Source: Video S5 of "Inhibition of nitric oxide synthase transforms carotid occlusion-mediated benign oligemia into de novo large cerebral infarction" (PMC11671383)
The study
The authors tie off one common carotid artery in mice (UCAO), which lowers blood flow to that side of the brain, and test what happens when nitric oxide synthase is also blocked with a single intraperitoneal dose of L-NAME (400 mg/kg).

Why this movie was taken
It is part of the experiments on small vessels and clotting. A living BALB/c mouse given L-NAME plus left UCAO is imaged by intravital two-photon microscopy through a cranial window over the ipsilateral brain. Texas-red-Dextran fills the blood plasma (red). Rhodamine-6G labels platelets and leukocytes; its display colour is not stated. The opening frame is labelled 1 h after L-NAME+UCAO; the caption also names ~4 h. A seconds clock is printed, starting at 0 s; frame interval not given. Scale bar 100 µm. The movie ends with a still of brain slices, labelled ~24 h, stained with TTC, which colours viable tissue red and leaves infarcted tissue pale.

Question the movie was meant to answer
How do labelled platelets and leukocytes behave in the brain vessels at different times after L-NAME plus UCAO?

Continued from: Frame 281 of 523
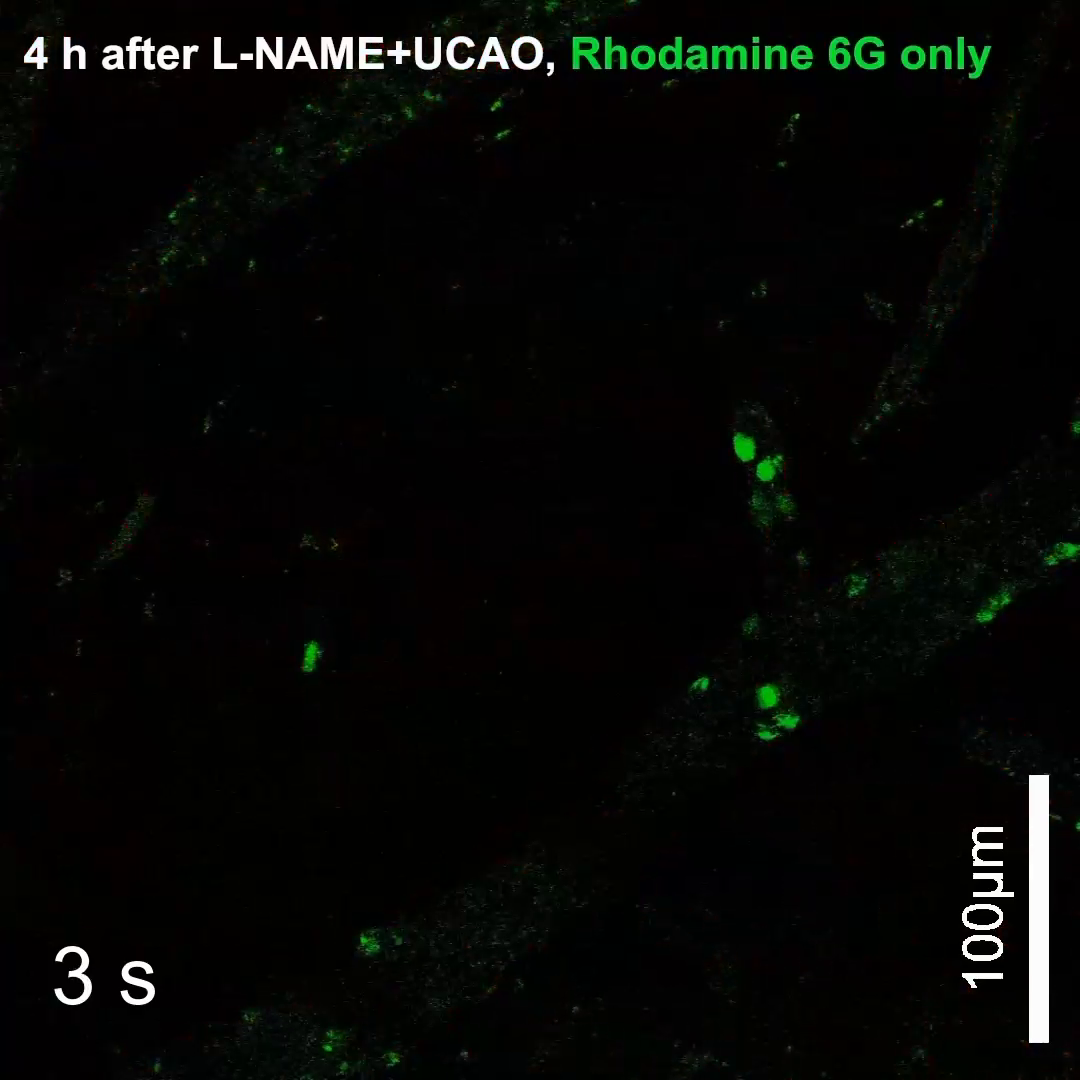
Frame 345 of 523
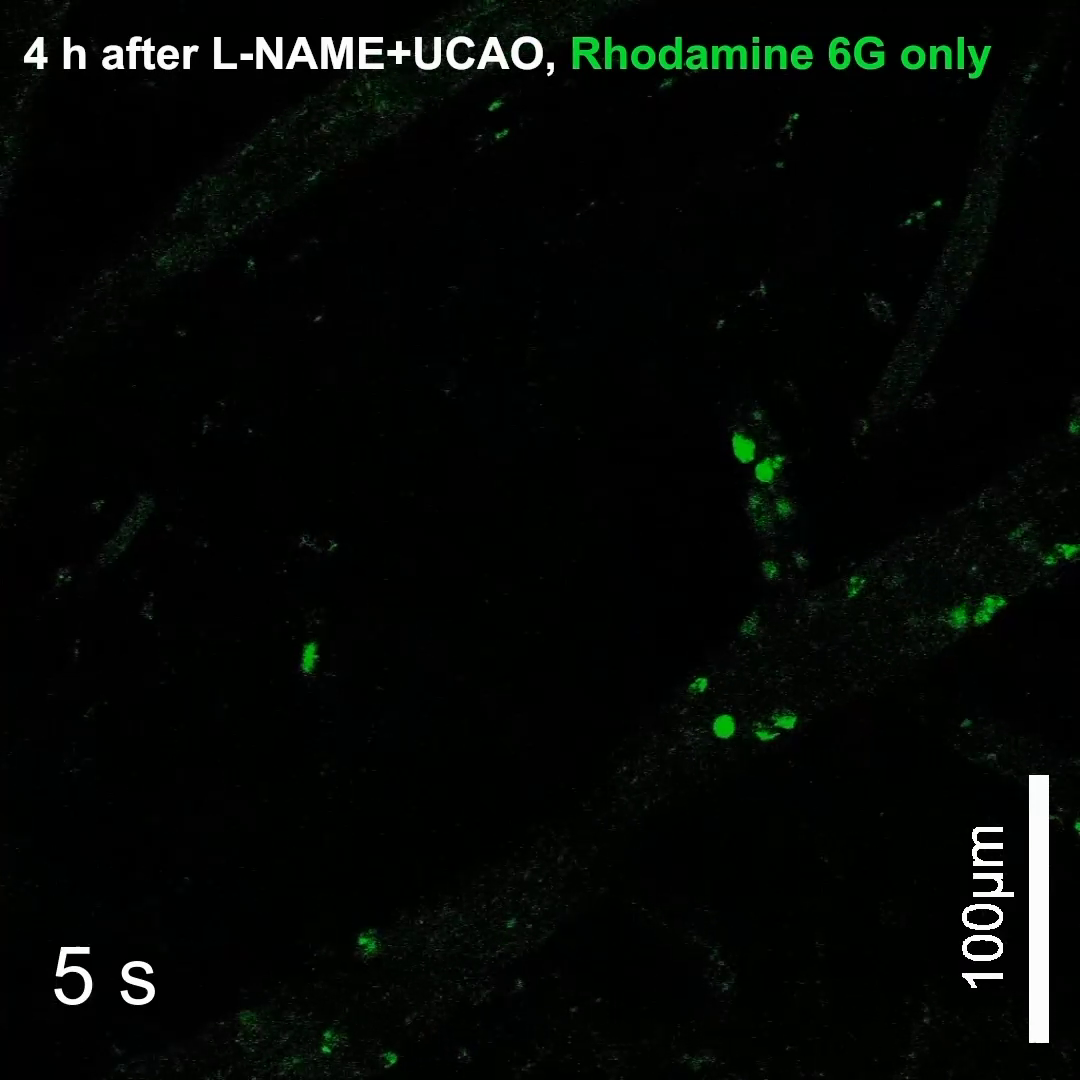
The trunk now behaves like a venule in which some leukocytes stay attached while others roll. The large labelled cell passes the wall-side pair without joining it and travels about 20 µm downstream between 3 and 5 s, quickest at first and then slowing to roughly 6–10 µm/s. Meanwhile other cells cross the trunk within about a tenth of a second. Such slow travel beside fast flow fits selectin-mediated rolling nearing arrest.

Farther upstream, a second cell arrives beside a wall-held group at about 4 s, lingers there for about a second, then edges away in the same direction. A smaller cell near the side branch's mouth creeps about 10 µm toward the trunk while the two large cells above it stay put. The branch therefore drains into the trunk, strengthening the venule reading and showing that its held cells do not fully block it.

In the upper vessel, flow is recovering: its specks slide together along the vessel, speeding up from about 15 to 35 µm/s. That is still slow for a vessel more than 30 µm wide. Labelled specks in the mottled branch also move away from the trunk at only tens of µm/s.

The capillary cell remains lodged, and no labelled clot spans the trunk.

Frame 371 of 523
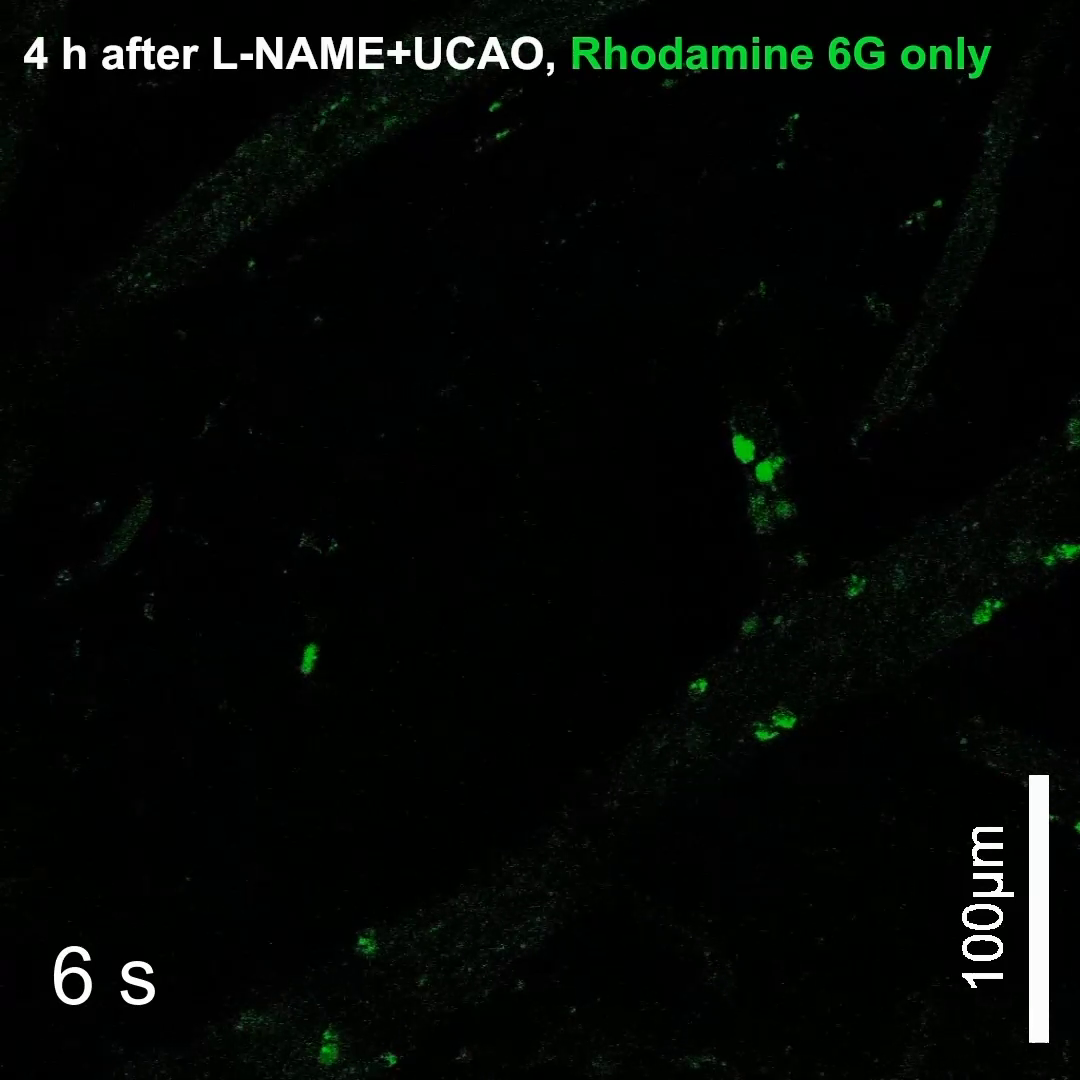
Rolling cells in the trunk suddenly let go, while firmly held ones stay. For about the first half second the large labelled cell only creeps, moving 4–5 µm, and the second cell slides roughly 15 µm away from its wall-side group. The second cell then leaves, and one image later the large cell is gone too. As it fades from its place, an elongated spot of similar strength appears about 53 µm downstream. If that is the same cell, it re-entered the stream at roughly 0.8 mm/s, far faster than it rolled; the overlapping fade argues against a skipped stretch of recording. The small cell at the side branch's mouth speeds up to about 35 µm/s as it nears the trunk and is lost as well.

These near-simultaneous departures could reflect a brief rise in flow that broke weak bonds. Alternatively, the upstream cell, released first on the same track, may have struck the other. Blood was already crossing the trunk quickly, so stop-start flow there is not needed to explain the creeping.

The wall-side pair, upstream group, two side-branch cells and lodged capillary cell remain, which strengthens the case for firm adhesion.

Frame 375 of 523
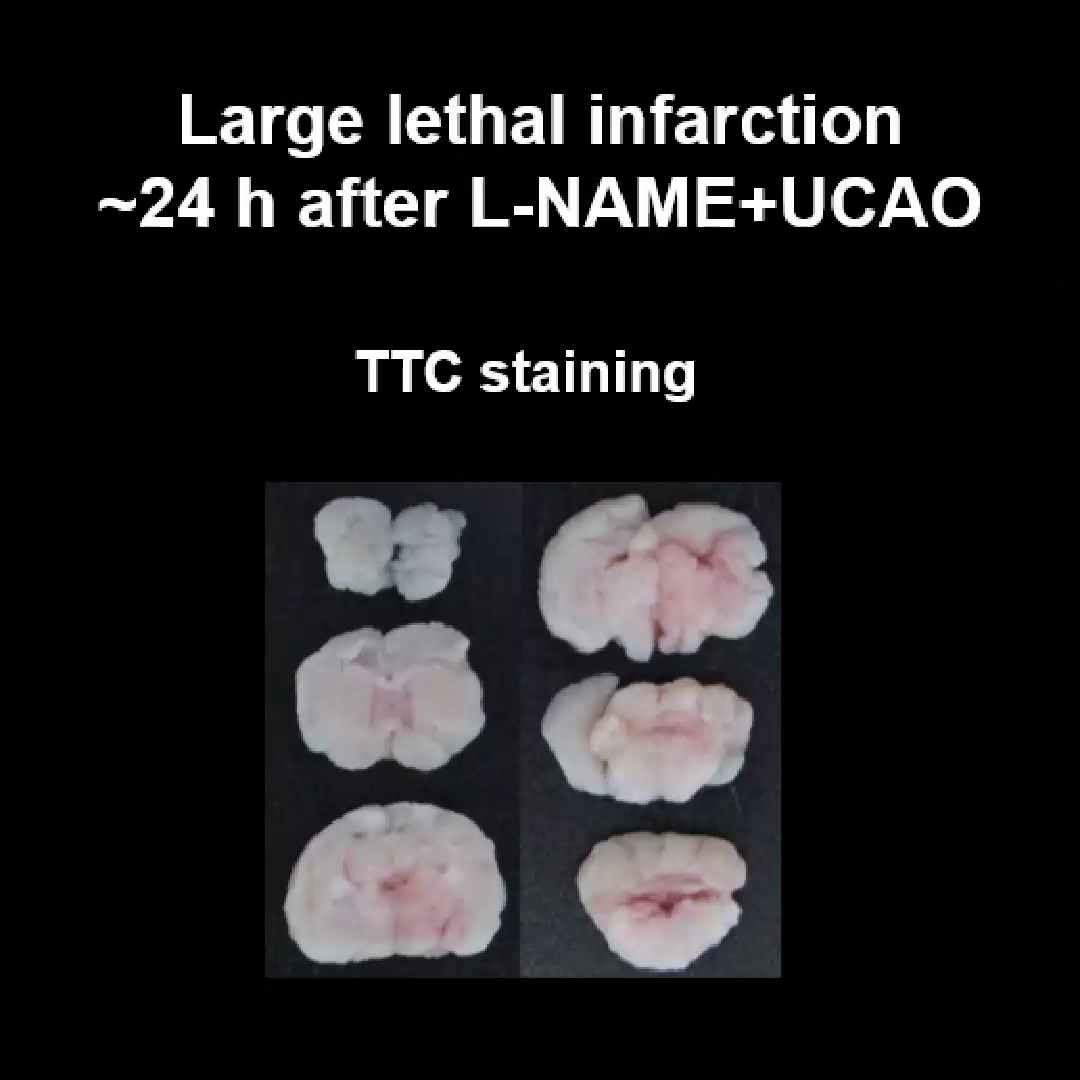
By about 24 h, much of the brain has probably lost the mitochondrial dehydrogenase activity that turns TTC red, and the authors label this a large, lethal infarction. The frontmost slice is almost wholly pale, and pallor covers cortex on both sides in the slices behind it. Pink persists mainly in deep midline tissue and the brainstem region, where vertebrobasilar supply may have helped. One slice is clearly paler in one hemisphere, as unilateral occlusion predicts. But even its pinker half is far from the deep red of the spared hemisphere in a companion L-NAME plus UCAO brain (Video 6), so damage probably reaches beyond the tied carotid's territory. Systemic L-NAME could have compromised collaterals, or terminal brain swelling or circulatory failure could have spread it. Delay after death or a weak staining batch would also lower the colour, so pallor may overstate the infarct.

The 4 h cell retention, probable capillary plug and near-halted upper vessel precede this endpoint and could have worsened perfusion, but about 20 h are unseen. Without a control or confirmation that this is the same mouse, the slices cannot show that they caused it.

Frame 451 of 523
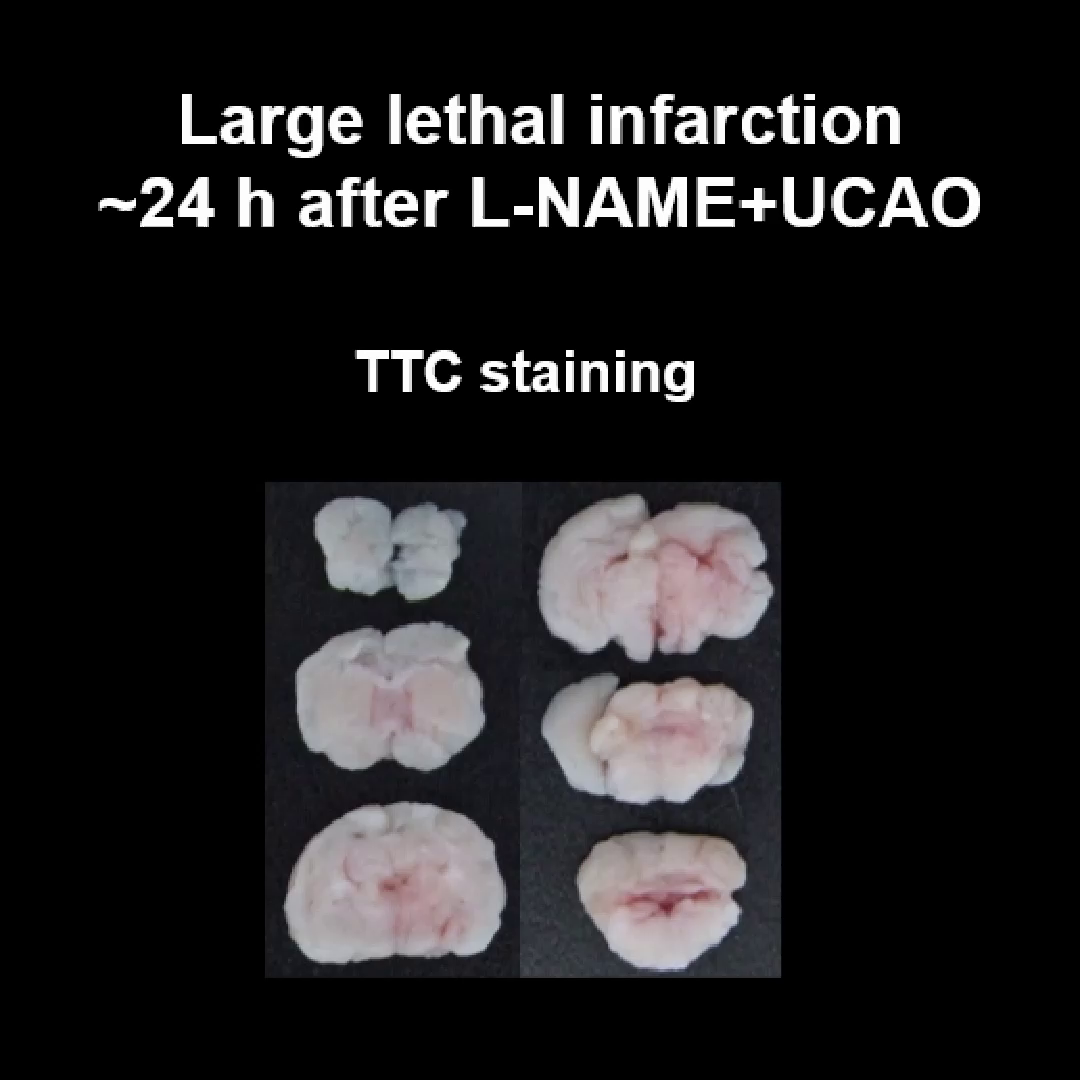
The tissue shows no new change, because this is the same still of TTC-stained slices from about 24 h. The steady pallor therefore says nothing about whether the infarct was still growing, and the slight shifts in tint are display variation rather than dehydrogenase activity.

The asymmetric slice remains the best sign of a one-sided component: one hemisphere keeps pink deep tissue while the other is paler. The sides are not marked here, but the paler half lies on the same side as the marked infarcts in companion brains from this study (Videos 4 and 6). If the slices are laid out alike, it is probably the side of the tied carotid. The midline pink needs some caution as a sign of surviving tissue, since the darkest streaks follow clefts and could be retained blood rather than TTC product. White matter also stains weakly in healthy brain, but that cannot explain pallor across so much cortical grey matter. Extensive loss of metabolic activity remains the likeliest reading, with its link to the 4 h cell retention still unproven.

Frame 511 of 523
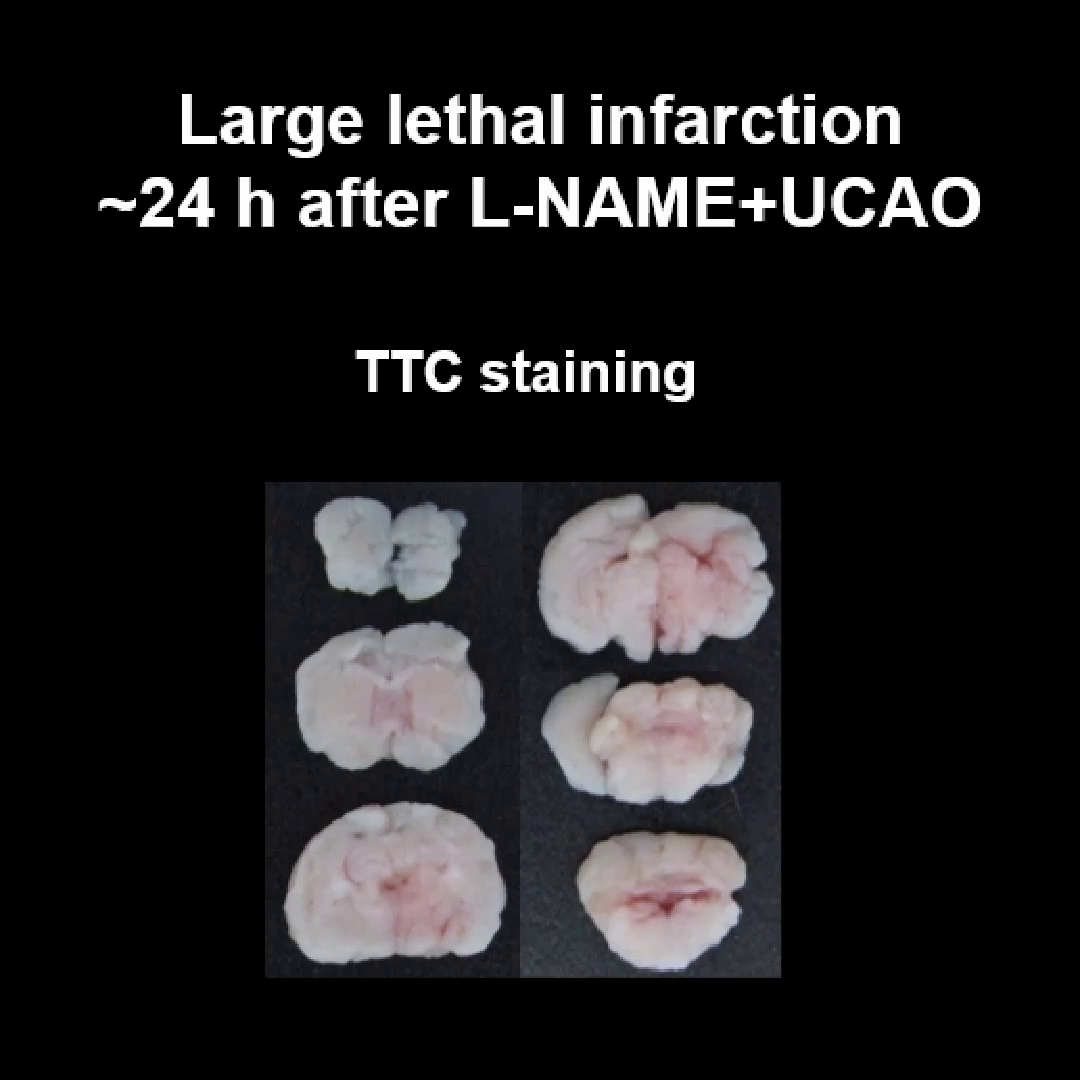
The tissue does not change, since this is still the same photograph of TTC-stained slices, so it adds no information on infarct growth or timing.

The hindmost slices, probably brainstem and cerebellum fed mainly by the vertebrobasilar arteries, are mostly cream to faint pink. They cannot be called infarcted from this alone. In a companion brain with a one-sided infarct (Video 4) the hindmost slices were not marked as infarcted, yet stained only slightly pinker. In another (Video 6) they were deep red. Staining strength therefore varies between brains, and terminal circulatory failure or delay after death could have lowered it here. The posterior cortex beside them is greyer still, so forebrain tissue probably fared worst.

Across the movie, labelled cells are sparse at 1 h. By 4 h many are held in the trunk and side branch, some roll along the trunk, and one probably plugs a capillary, while the trunk stays open. The upper vessel's blood nearly halts and reverses before slowly recovering. This fits leukocyte and possibly platelet retention in venules together with failing inflow before infarction, rather than a large clot in the imaged vessels. Whether either contributed to the infarct remains untested here.

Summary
Endothelial nitric oxide normally relaxes vascular smooth muscle and restrains platelet and leukocyte adhesion, while collaterals can offset a closed carotid. L-NAME plus UCAO weakens both protections. At 1 h (0–6 s clip), dextran filled the large vessels and few labelled cells stuck; some passed through the trunk in free flow, while red cells in the mottled branch moved at only about 30 µm/s. At 4 h, in what looks like the same field, compact Rhodamine-6G-positive cells were held in the trunk and side branch. A rod-shaped cell, probably a leukocyte, was lodged in a capillary. One large cell arrived fast, braked, and rolled down the trunk, slowing from about 60 to 6–10 µm/s before it and two others were released near 6 s; the held cells stayed. Meanwhile blood in the upper vessel drifted one way, almost halted, then reversed and slowly sped up. The trunk remained open, with no labelled clot bridging it. By about 24 h, TTC-stained slices were mostly pale, indicating extensive loss of mitochondrial dehydrogenase activity. The movie does not show how cells built up between 1 and 4 h, or how the infarct followed.

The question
Largely answered for these seconds. Labelled cells go from sparse and passing at 1 h (frames 1–187, clearest 95–187) to numerous, mostly stationary, with some rolling at 4 h (frames 189–371, clearest 279–345). Capture and braking (240–275), slow rolling beside fast-passing cells (253–360), and held cells outlasting the loss of rolling ones (345–371) support adhesion, with a probable capillary plug. Companion Video 6 shows few labelled cells before treatment, at 10 min and at 1 h, some at 4 h and many at 24 h, in keeping with this order. Cells about 10 µm across are likely leukocytes, but Rhodamine-6G cannot separate leukocytes from platelet clumps. Clips of seconds cannot establish firm arrest. Diffuse signal and tissue specks are also brighter at 4 h, so gain or dye loading may exaggerate the increase. Without L-NAME-only or UCAO-only mice, the two causes cannot be separated; the TTC still (375–511) does not show causation.

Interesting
At 4 h, blood in the upper vessel moves one way at about 30–50 µm/s, nearly stops for about a second, then reverses to about 35 µm/s (193–371), while cells still cross the trunk quickly. The upper vessel also looks narrower than at 1 h. Failing or competing inflow, perhaps with arteriolar constriction as in companion Video 4, would fit. Confidence is high for the reversal, low for its cause. Label arterioles and record diameter, red-cell speed and blood pressure together for minutes.

Large labelled cells collect in the faster trunk and its side branch but not in the nearly halted upper vessel. Slow flow alone therefore does not explain retention; venular endothelial adhesion is likelier. Confidence is moderate. Image full vessel depth, label veins and block P-selectin.

TTC pallor reaches both hemispheres although one carotid was tied. Systemic L-NAME may have impaired collateral supply, or terminal swelling, circulatory failure or delayed staining may have spread it. Confidence is high for the bilateral pallor, low for its cause, since staining strength differs between the study's brains. Compare L-NAME alone and UCAO alone, image perfusion in both hemispheres over 24 h, and stain immediately at fixed times before death.

